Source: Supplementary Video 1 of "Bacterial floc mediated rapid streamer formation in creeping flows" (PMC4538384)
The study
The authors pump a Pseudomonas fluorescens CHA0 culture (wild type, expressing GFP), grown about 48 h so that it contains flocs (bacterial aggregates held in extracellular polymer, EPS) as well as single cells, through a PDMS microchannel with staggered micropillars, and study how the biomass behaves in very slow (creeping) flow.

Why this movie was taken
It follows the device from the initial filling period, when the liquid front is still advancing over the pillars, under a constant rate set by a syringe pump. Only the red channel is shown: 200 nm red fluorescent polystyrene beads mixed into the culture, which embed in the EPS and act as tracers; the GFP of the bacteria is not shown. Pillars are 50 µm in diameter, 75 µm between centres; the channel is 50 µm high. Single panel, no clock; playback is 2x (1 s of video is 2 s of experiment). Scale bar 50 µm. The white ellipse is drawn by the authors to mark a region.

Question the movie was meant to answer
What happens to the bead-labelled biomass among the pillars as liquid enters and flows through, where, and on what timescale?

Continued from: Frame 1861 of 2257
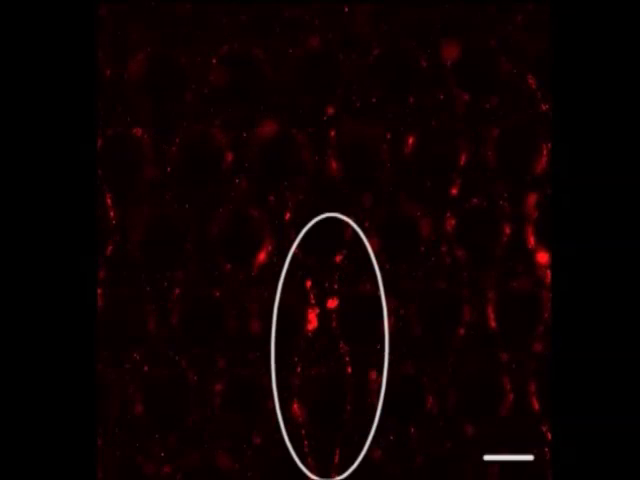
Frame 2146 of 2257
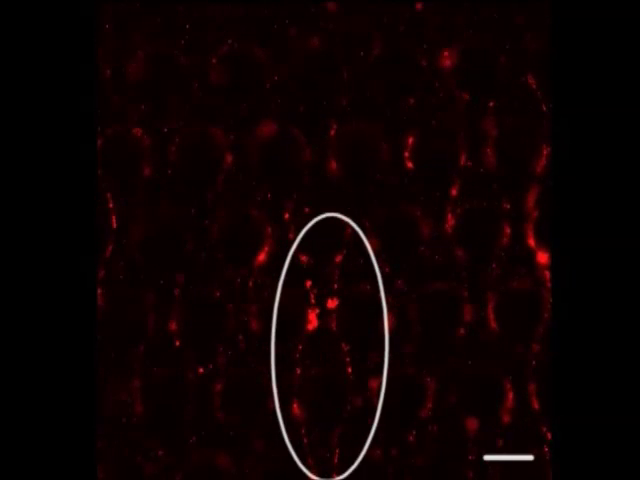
The matrix network inside the ellipse has settled into a nearly steady state, and further growth is coming from new footholds elsewhere. The head and knob remain about 35 µm apart, the floc caught across the passage holds, and the downstream bead strings keep their curves while free material is replaced. The EPS is therefore not creeping measurably here, probably because wall attachment or elastic tension balances the drag.

By mid-interval a small body settles on a pillar's downstream flank about 25 µm upstream of the knob and persists, extending the line of footholds without visibly joining it.

Farther upstream, a captured floc roughly 20 µm long gains a neighbour rather than being drawn out. In the first third of the interval a bright body meets its upstream end, probably slides some 35 µm along it within a few frames, and stops at its downstream end. The result is a beaded streak of about 30 µm that then keeps its shape, so a flow-aligned filament can be assembled floc by floc. Another foothold persists on a pillar beside the ellipse. A broad floc brushes past one deposit late and is not kept, so capture remains selective.

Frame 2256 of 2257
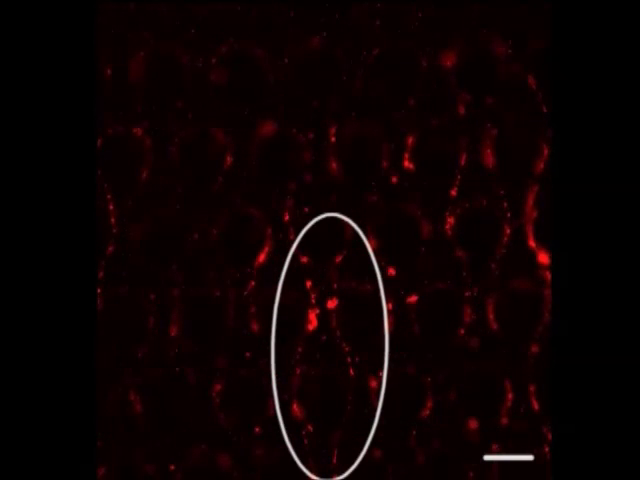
The matrix network ends by filling in its existing lines, with little further stretching. Inside the ellipse, the head and knob remain about 35 µm apart, while the path below the floc caught across the passage becomes a nearly continuous bead line about 70 µm long. Upstream, beads also accumulate between two footholds and along the far side of the same pillar, where they persist. Sticky EPS, dimly labelled until now, probably snags passing beads, so brighter strings need not mean new matrix. I therefore overstated how settled the ellipse was: its geometry is steady, but bead capture continues.

New flocs are still being caught. The flow-aligned deposit upstream gains a small body at its downstream end late on. Beside the ellipse, a floc about 12 µm long swings some 25 µm from a pillar's upstream face to its shoulder and then stops, while a compact body settles on the wall across the same gap; both are brief evidence of attachment. The lines follow pillar flanks from row to row, consistent with streamers, but unlabelled EPS continuity and free suspension remain unproven.

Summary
Flocs, bacterial communities held together by viscoelastic EPS, are carried through the pillars, stick at a few points, and become flow-aligned lines once the flow stops pausing. The frame rate is not given. If it is 30 per second, the movie covers about 150 s of experiment. Until soon after frame 481 (about 32 s), the liquid front advances by pinning and slipping, while a large floc stays round through each burst. The first flocs already catch on pillar walls as the front passes (frames 446–525). From then until frame 1429 the flow is stop-and-go, with near-standstills between bursts; more clumps anchor, but strings and tails come and go. At about frame 1431 (95 s) free material turns into long streaks, and afterwards no comparable pause is seen. Filament-like lines appear at frame 1441, a floc is visibly elongated by 1461, and lines persist by 1576 (105 s). The area of persistent bead signal rises about five-fold between about frames 1400 and 1500, then only about 1.5-fold to the end, as existing lines catch flocs and beads. This is too fast for bacterial growth, so preformed biomass is being rearranged.

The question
The movie answers this largely. The biomass goes from free flocs (frames 1–446), to scattered clumps on pillar walls (about 446–1429), to flow-aligned lines along pillar flanks and into the gaps downstream (1441–2256). The ellipse and one lateral edge show this best. On the assumed frame rate, a single capture takes about a second or less, and lines appear and become established within seconds of the change to sustained flow. Later work on the same kind of system also reports streamers forming within seconds as the flow stabilises (PMC4997318). Frames 1461 and 1576 support stretching of attached flocs; frames 1861, 1941–1949 and 2256 support later trapping, including filaments assembled floc by floc. The ellipse's head and knob then stay about 35 µm apart. This movie does not prove that EPS is continuous between beads, that the lines hang freely, or that every line began as one stretched floc. The companion movie, whose clock runs from 12 to about 17 min, shows more continuous lines along pillar flanks and one strand whose end shifts downstream and joins the next piece, so at least that strand was not wholly fixed to a wall. Field brightness also jumped at frame 1431, so exposure or gain changed together with the flow.

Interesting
Wetting was cooperative: neighbouring menisci released in turn, dragging the large floc sideways (frames 386–481). One of two flocs that parted around a pillar stopped on its flank during such a burst and was kept. I am sure of the jumps, less so that they promote capture. Comparing prewetted and air-filled devices would test it.

Lines appeared just as stop-and-go flow became sustained. The same change removed or faded several older clumps while others held. Steady drag may be what draws flocs out, or faster flow may simply deliver more of them. The timing is clear; the cause is a guess, because delivery and shear changed together. Stepping the flow rate in a filled device, with floc-rich and then floc-free medium, would separate them.

Capture was selective, and strings gained beads and flocs while their geometry held. Many flocs touched deposits and left, while others slid along a deposit or string and stopped. Captured EPS may form a sticky, self-reinforcing trap whose thinnest parts stay unseen until beads land. I am fairly sure of the trapping, less so of hidden threads. Labelling EPS with a lectin or dye, imaging GFP, and taking confocal stacks would show continuity and wall contact; switching to bead-free medium would separate bead capture from matrix stretching.

